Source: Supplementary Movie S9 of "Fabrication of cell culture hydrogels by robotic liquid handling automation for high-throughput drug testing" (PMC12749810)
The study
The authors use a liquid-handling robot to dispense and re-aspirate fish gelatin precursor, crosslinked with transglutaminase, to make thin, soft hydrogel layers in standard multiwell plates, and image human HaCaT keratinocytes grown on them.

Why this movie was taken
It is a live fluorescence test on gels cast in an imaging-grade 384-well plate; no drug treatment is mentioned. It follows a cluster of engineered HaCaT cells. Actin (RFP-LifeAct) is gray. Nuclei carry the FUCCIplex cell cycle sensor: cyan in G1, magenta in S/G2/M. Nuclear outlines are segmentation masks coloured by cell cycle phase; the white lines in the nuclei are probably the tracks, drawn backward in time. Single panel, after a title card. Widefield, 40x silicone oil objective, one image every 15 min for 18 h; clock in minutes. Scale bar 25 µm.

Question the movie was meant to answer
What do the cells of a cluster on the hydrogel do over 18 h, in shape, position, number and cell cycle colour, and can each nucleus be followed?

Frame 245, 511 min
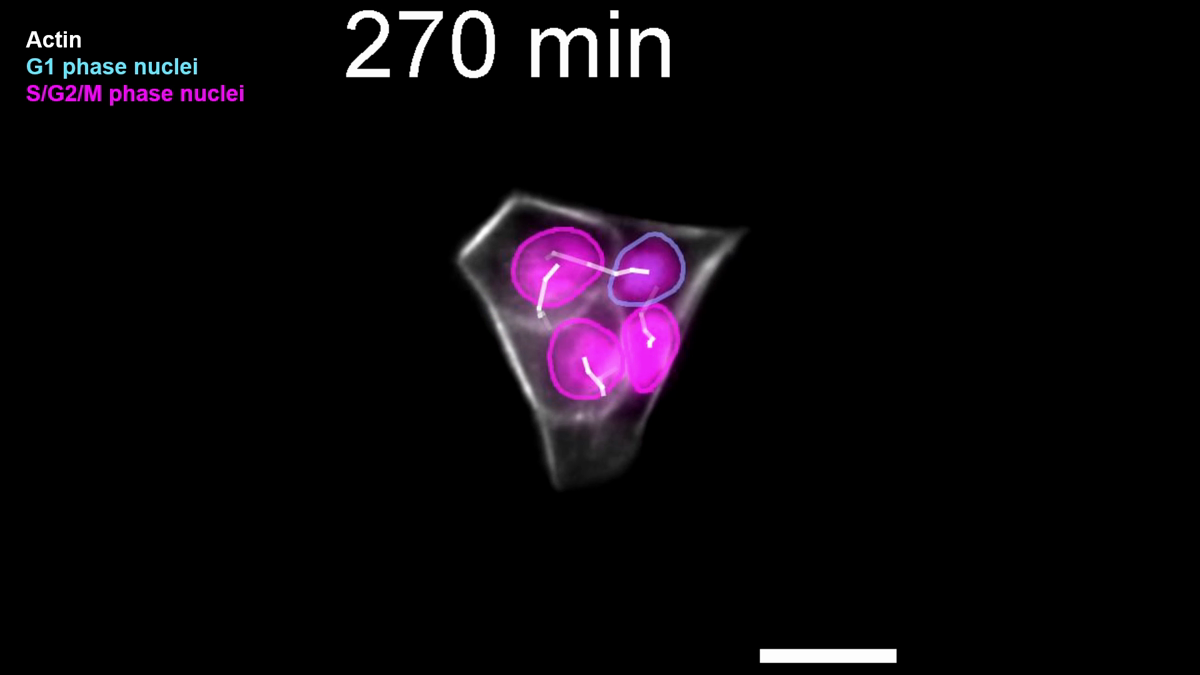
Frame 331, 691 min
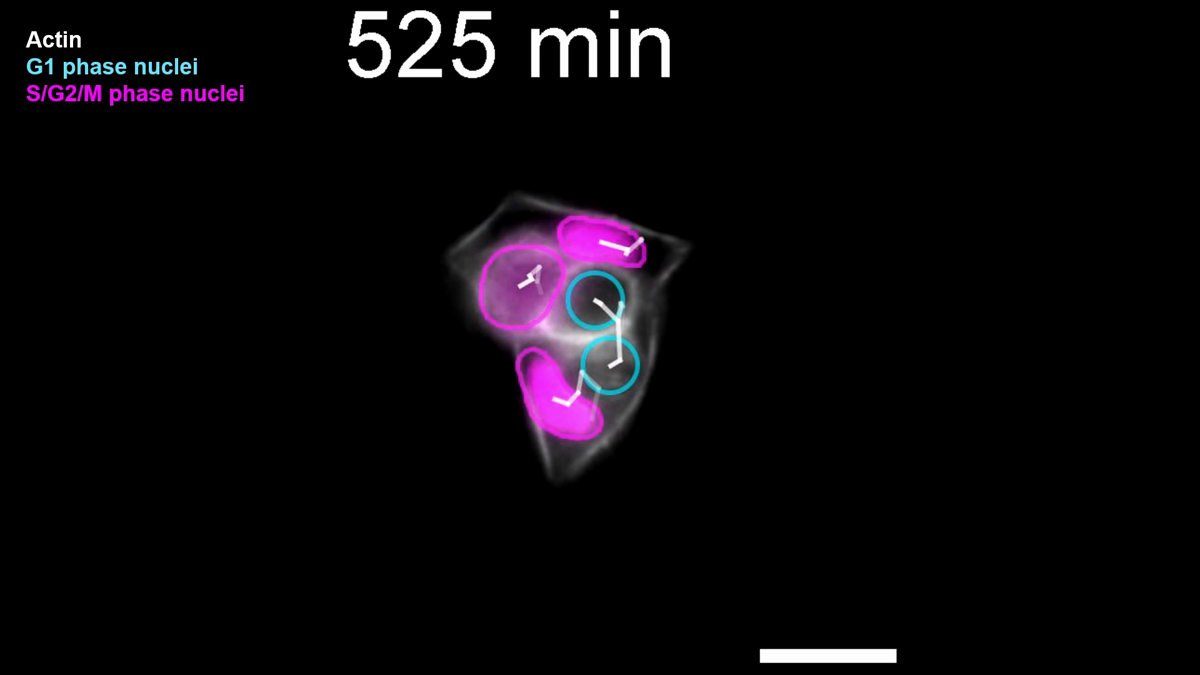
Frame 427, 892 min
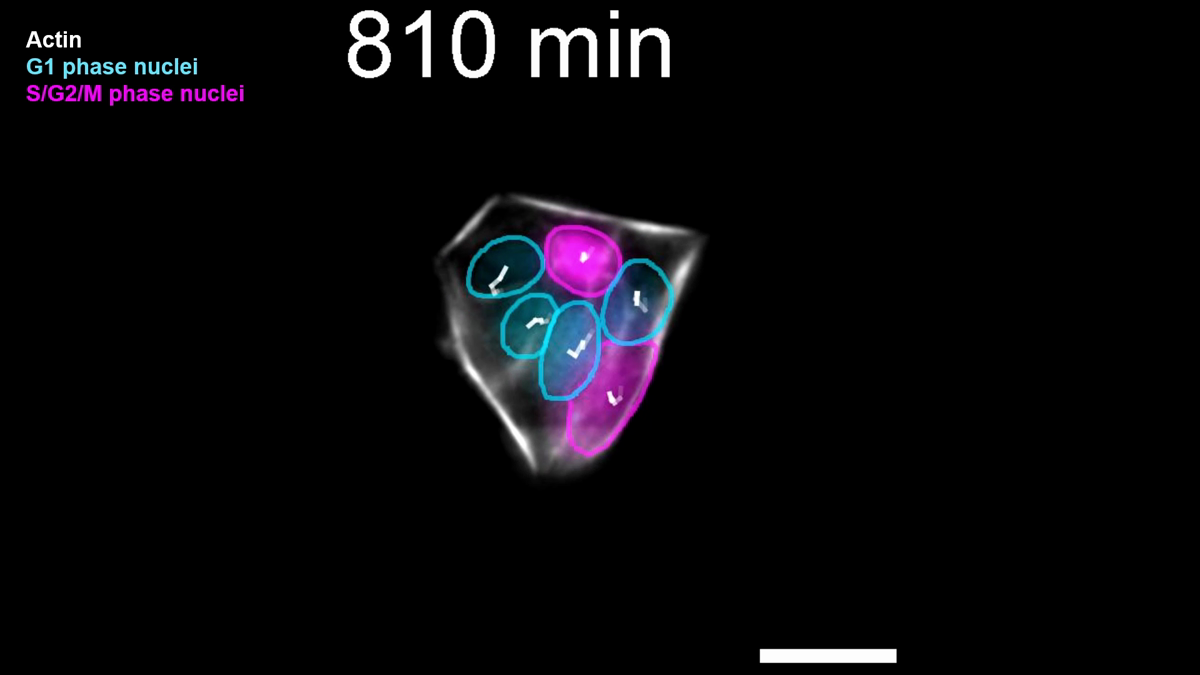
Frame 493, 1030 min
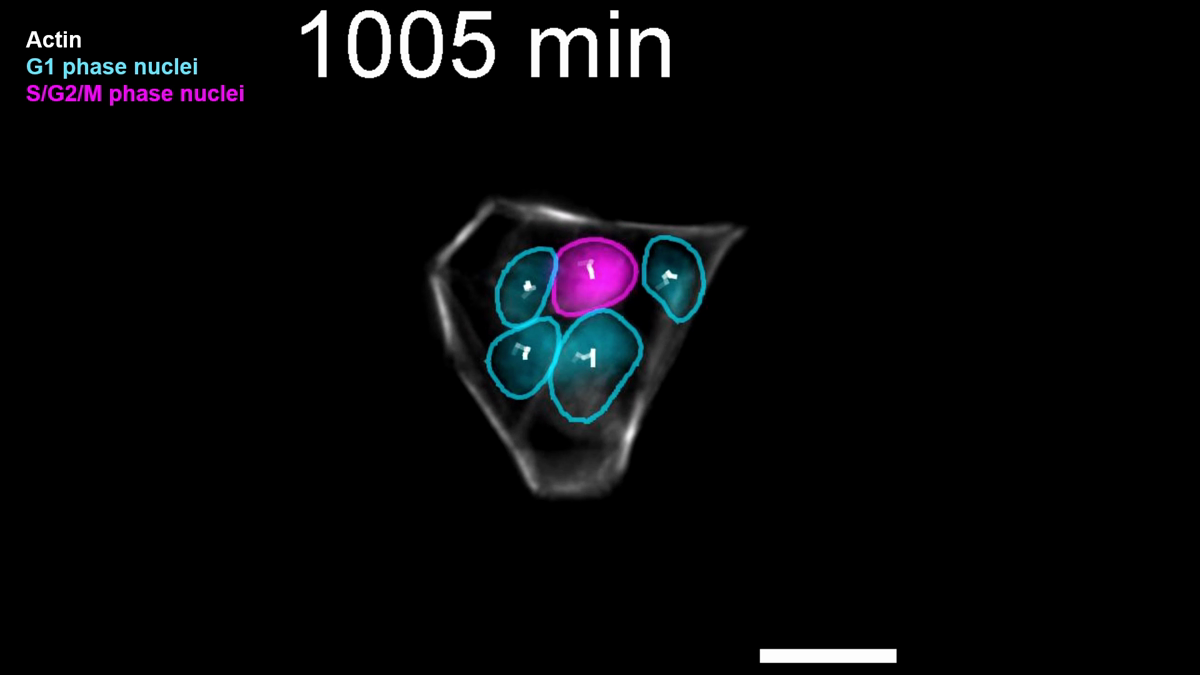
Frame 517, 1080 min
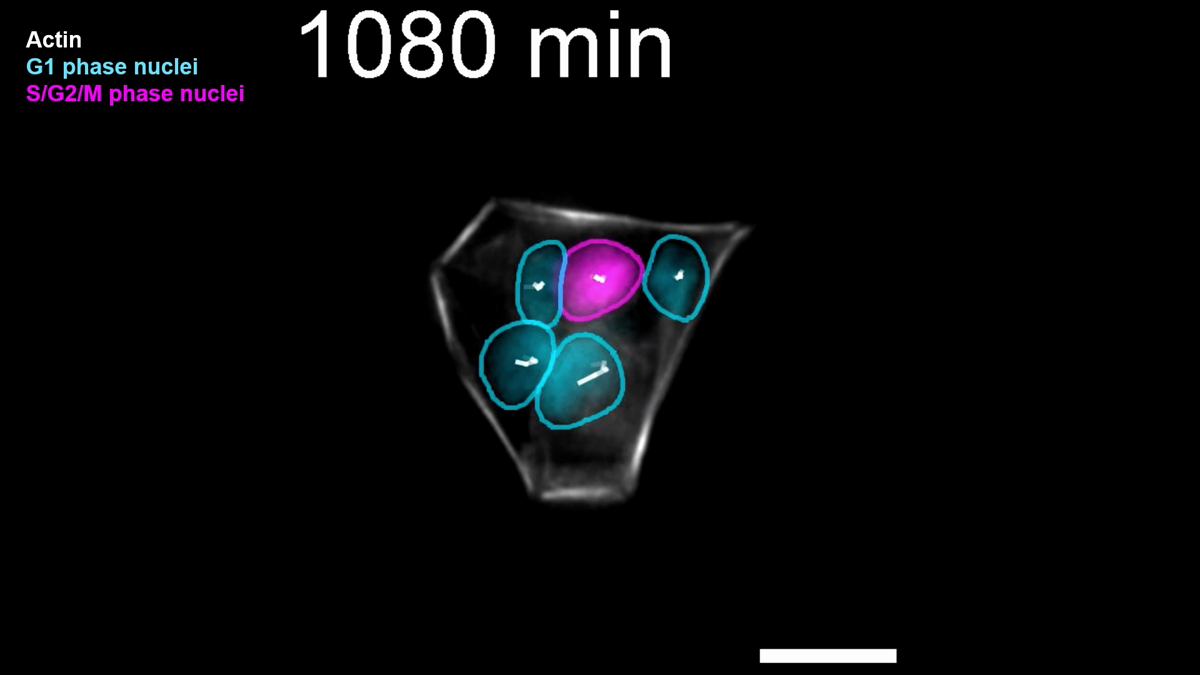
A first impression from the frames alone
Dark oval in the LifeAct signal may be the unlabelled nucleus of a missing daughter. Frames: at about 930-990 min the region vacated by the third mitosis contains a rounded area darker than the surrounding actin haze, about the size of a nucleus, with no outline or reporter. Knowledge: a nucleus usually excludes much of the LifeAct signal, and early G1 nuclei were dark in both reporters after the first two divisions. Inference: the negative shadow could locate a hidden daughter and so help settle whether six or seven cells end the movie. A thin or actin-poor patch of cytoplasm could look the same.

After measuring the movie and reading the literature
Dark actin patch: nucleus or thin spot, unresolved
In one cluster of skin cells a dark, compact patch in the actin signal lasts about two and a half hours after a third cell divides, but without a DNA stain the movie cannot tell a hidden daughter nucleus from a thin or actin-poor spot.

No DNA stain, z-stack or raw actin exists for this movie, so what the dark patch is cannot be tested directly. What follows concerns one patch in one cluster.

A cluster of HaCaT cells on gelatin divides twice under annotation. A third cell then enters mitosis near the blunt lower end: its magenta nucleus goes diffuse at 810-855 min and its mask is gone at 870 min, with no new outlines. The reader proposed that a dark oval there is a hidden daughter nucleus.

The patch is real in the displayed actin. It is present in 11 of 11 acquisitions from 915 to 1065 min, at the clipped black level, with brighter actin round it. In 9 of 11 it is compact, 38-73 µm2; a looser threshold gives 59-99 µm2 in four frames, in the range of the authors' circles for dark daughters. In the last two it is a 3:1 strip, and by 1080 min it has mostly filled.

Two measurements speak against reading it as a nucleus. Darkness is not specific: reporter-free gaps of 35 µm2 or more occur elsewhere in 44 of 73 acquisitions, including 16 of 34 before any division. And known dark daughters cast shadows only weakly: 8 of 32 circles fall below an inside/outside ratio of 0.7, against 51 of 480 random discs.

Two measurements speak for it. Matched for size and shape, only two other gaps, both in one frame, resemble the patch; none persists so compactly. And true G1 nuclei are as dark as a few grey levels. Absence of cyan says little, because 2 of 4 earlier daughters measured took about 195-225 min to turn cyan, roughly the time left after the third mitosis.

I therefore favour a thin or actin-poor spot uncovered as the lowest cyan nucleus moved away (about 65%, inferred) but leave about 25% for a daughter nucleus. The first reader's final cell count cannot be settled from it.

The source paper does not mention the patch. It says early G1 cells lack signal and daughters were recovered by hand. The nearest paper opened uses nucleus-shaped voids in tubulin to find such nuclei and reports annotator disagreement, so the idea is known; only this unresolved instance is new. Fig. 6c draws two undivided magenta tracks to 18 h, while the movie keeps one magenta nucleus after 870 min. Other movies cannot test this.

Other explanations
1. Reporter-dark daughter nucleus (about 25%). For: compact for 9 of 11 frames, enclosed by brighter actin (83-100% of its rim), in the lower compartment after the third mitosis, with two daughters untracked. Missing cyan is weak evidence against: 2 of 4 earlier daughters measured passed about 15 cyan levels at roughly 735-765 min, about 195-225 min after division, close to the end of the movie for the third pair. Against: stretching and loss of the shape at 1050-1080 min; no DNA signal.
Control, mixed: at the authors' circles for known dark daughters (540-645 min), 8 of 32 discs have an inside/outside actin ratio below 0.7, against 51 of 480 random discs (25% versus 11%); medians 0.90 versus 1.13, p=0.046, pooled over time and not independent. So 24 of 32 show no clear shadow. A first version without hull limits gave median 1.17. At 615-645 min a few circles are strongly dark (ratios 0.00-0.31). Circles look hand-placed, so misses may be misplaced circles.
2. Vacuole or hole in the sheet (about 7%): not separable without z or phase.
3. Focus change alone (about 3%): cortex stays sharp and the patch is local.

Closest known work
PMC13079876 (opened, passages read): HaCaT and HT1080 cells with a FUCCI sensor plus tubulin or actin reporters. No signal in early G1; tubulin located nuclei around mitosis; one annotator inferred low-signal nuclei from nucleus-shaped voids in tubulin, with annotator disagreement; tubulin-only network 8.6% false positives. Same: the negative-shadow logic. Differs: tubulin for HaCaT rather than LifeAct, and many annotated nuclei rather than one patch. Left as new: only this single unresolved patch.
PMC12749810 (source, opened, passages read): early-G1 dark gap and manual recovery of daughters.
PMC9258891 (FUCCItrack, search listing only, not opened).

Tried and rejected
Filling outlines to measure masks failed where they touch; eroded interiors were used instead. Absolute darkness as a discriminator: rejected, since nuclei and reporter-free gaps both reach the floor. My first claim that equivalent gaps are common elsewhere was tested with shape matching and did not hold (2 gaps in 1 frame elsewhere versus 9 of 11 patch frames); it is narrowed to darkness only. My first claim that the patch is too small for a nucleus is withdrawn because it depends on threshold. Faint cyan right of the low nucleus at 1065-1080 min (means 1.8, 2.8; 9-14 in profile) could be a daughter turning cyan, but a similar halo was there at 915-960 min; not claimed. Opening MOESM8 returned S5.

